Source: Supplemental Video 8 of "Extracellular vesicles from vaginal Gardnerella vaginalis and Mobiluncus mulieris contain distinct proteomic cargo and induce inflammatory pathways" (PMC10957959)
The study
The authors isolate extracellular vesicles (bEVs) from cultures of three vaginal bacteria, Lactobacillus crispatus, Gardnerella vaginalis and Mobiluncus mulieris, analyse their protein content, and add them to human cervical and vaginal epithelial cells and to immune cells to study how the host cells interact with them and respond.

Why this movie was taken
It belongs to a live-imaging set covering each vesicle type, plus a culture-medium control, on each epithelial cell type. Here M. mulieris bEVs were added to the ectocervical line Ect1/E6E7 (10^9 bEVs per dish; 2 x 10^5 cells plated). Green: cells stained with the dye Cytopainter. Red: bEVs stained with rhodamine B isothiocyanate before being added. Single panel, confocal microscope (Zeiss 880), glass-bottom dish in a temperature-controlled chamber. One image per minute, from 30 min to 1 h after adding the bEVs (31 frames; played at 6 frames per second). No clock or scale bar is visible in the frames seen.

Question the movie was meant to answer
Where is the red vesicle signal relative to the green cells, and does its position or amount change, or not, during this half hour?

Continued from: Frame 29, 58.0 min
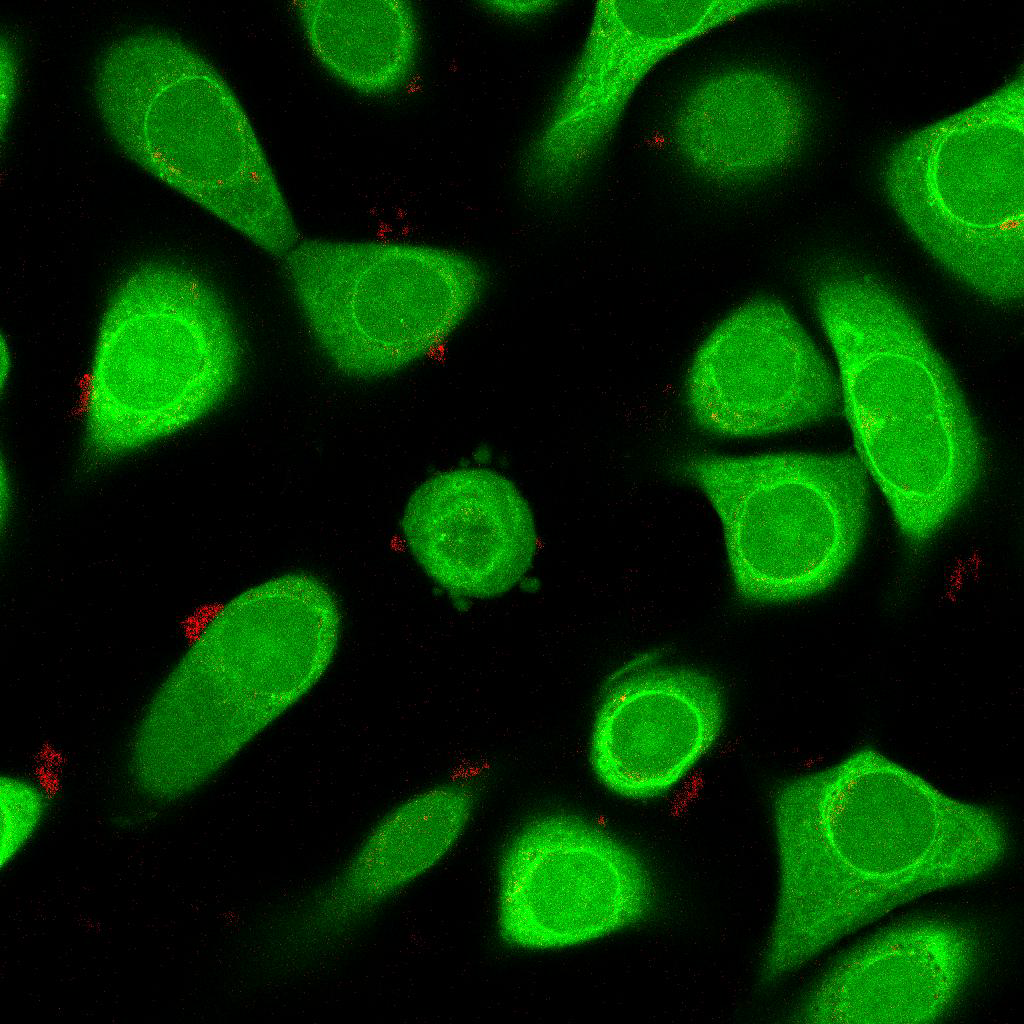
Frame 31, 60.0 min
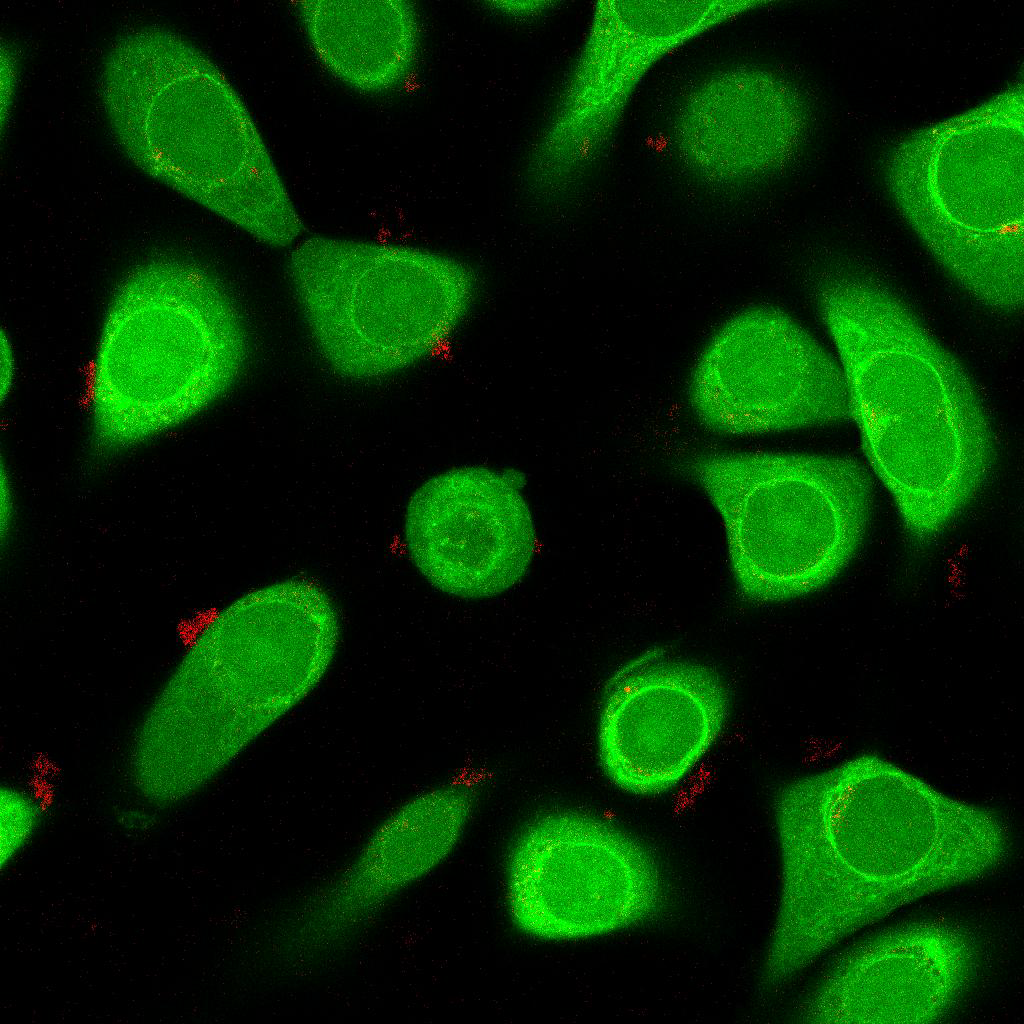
The rounded central cell pulls in nearly all its blebs within a minute, so its cortex still works. The ring of buds at 58 minutes is reduced to one tiny bud at 59, and one larger bud stands on its upper shoulder by 60, while its diameter and dye hold. In other cells, the actin cortex reassembles in retracting blebs (PMC7817837). A living, contractile cell fits, but mitotic rounding, recovery and stalled apoptosis remain unresolved.

The patch I placed at the angular cell's shoulder slides on and spreads just off the membrane, so it has approached the cell but not clearly bound. The small rounded cell keeps its trailing cluster outside and its bright speck beside the nucleus; the elongated cell's flank cluster also stays external.

Over the half hour, vesicle aggregates moved, merged and followed cells without clear engulfment of any large one. One small front patch ended inside its cell's margin and faint, as entry or overgrowth by the margin would leave it. Perinuclear specks persisted without an overall rise, so most of what they report, probably uptake, had happened before 30 minutes or was balanced by loss.

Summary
Ect1/E6E7 cells crawled over the glass and carried bacterial vesicle aggregates along their surfaces, without visibly engulfing any large one. At 30 min, strong rhodamine patches already sat at tail tips and flanks, or apparently free, and weaker specks lay beside nuclei. From 30 to 60 min, the tapering cell's cluster followed its retracting tail, and the elongated cell's flank cluster moved with that flank, keeping its signal, probably held by membrane or adhering matrix. New contacts also formed: a cluster built on an upper cell's lower edge from 52 min to 60, and the rear cluster of another upper cell nearly doubled its signal from 42 to 60 min. Two upper cells joined at about 44 min; two cells of a group of three parted by 54.

One central cell retracted its tail by 42 min, blebbed violently from 44 to 50, then became a nearly smooth sphere by 54. Its nuclear outline halved in width by 48 min and partly re-expanded. Smaller blebs continued to form and retract until 60. It kept its dye, so membrane rupture is unlikely, but its fate is unresolved. No neighbour blebbed this way.

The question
Most strong vesicle signal lies outside the cells or at their margins throughout. Its position changes as aggregates follow cells, gather or drift, but no large cluster clearly enters cytoplasm. One small front patch passes from the margin at 42 to 46 min to just inside it by 50 and deeper by 60 while fading: engulfment, or the margin growing past it.

Specks inside cell outlines, many beside nuclei, number about 50 to 80 per frame, exceed dye bleed-through, and show no rise in total signal from 30 to 60 min. The same cell line given the medium control shows none, so vesicle uptake before 30 min is the likeliest reading. In the companion movie of these vesicles on endocervical cells the same measure more than doubles late in the half hour, so a rise would have been detectable. The movie answers partly: one plane, no endosomal marker and no earlier frames leave entry itself unproved, and slow uptake balanced by loss cannot be excluded.

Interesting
First, the central cell's violent blebbing subsided. Mitotic rounding with an unstable cortex, stalled apoptosis or recovery from injury could explain this; blebbing and nuclear condensation can reverse in stressed neuronal cells (PMC10329692). Vesicles need not be the cause: in the medium control a cell of this line also rounds and starts to bud. In the endocervical movie a blebbing cell reseals within minutes and stays a small undivided sphere to the end. I am confident of the reversal, not its cause. Label DNA, caspase-3/7 activity and membrane permeability, follow for hours, and compare medium and low-light controls.

Second, several clusters persist at tails or trailing sides. Membrane retraction or rearward cortical flow could sweep vesicles there, perhaps delaying uptake. Co-movement is clear; the mechanism is a guess. Image membrane and actin in three dimensions, inhibit myosin II, and compare inert beads.

Third, the apparently binucleate cell shows two rims at 30 min, a dividing line that fades after about 42, and a single notched outline by 46 to 60. It may have a lobed nucleus seen at changing depth; nuclear fusion is less likely. Confidence is low. Image a lamin and DNA label through the full depth, and check untreated cells, since E7 causes centrosome abnormalities that raise the risk of chromosome missegregation (PMC3120798).

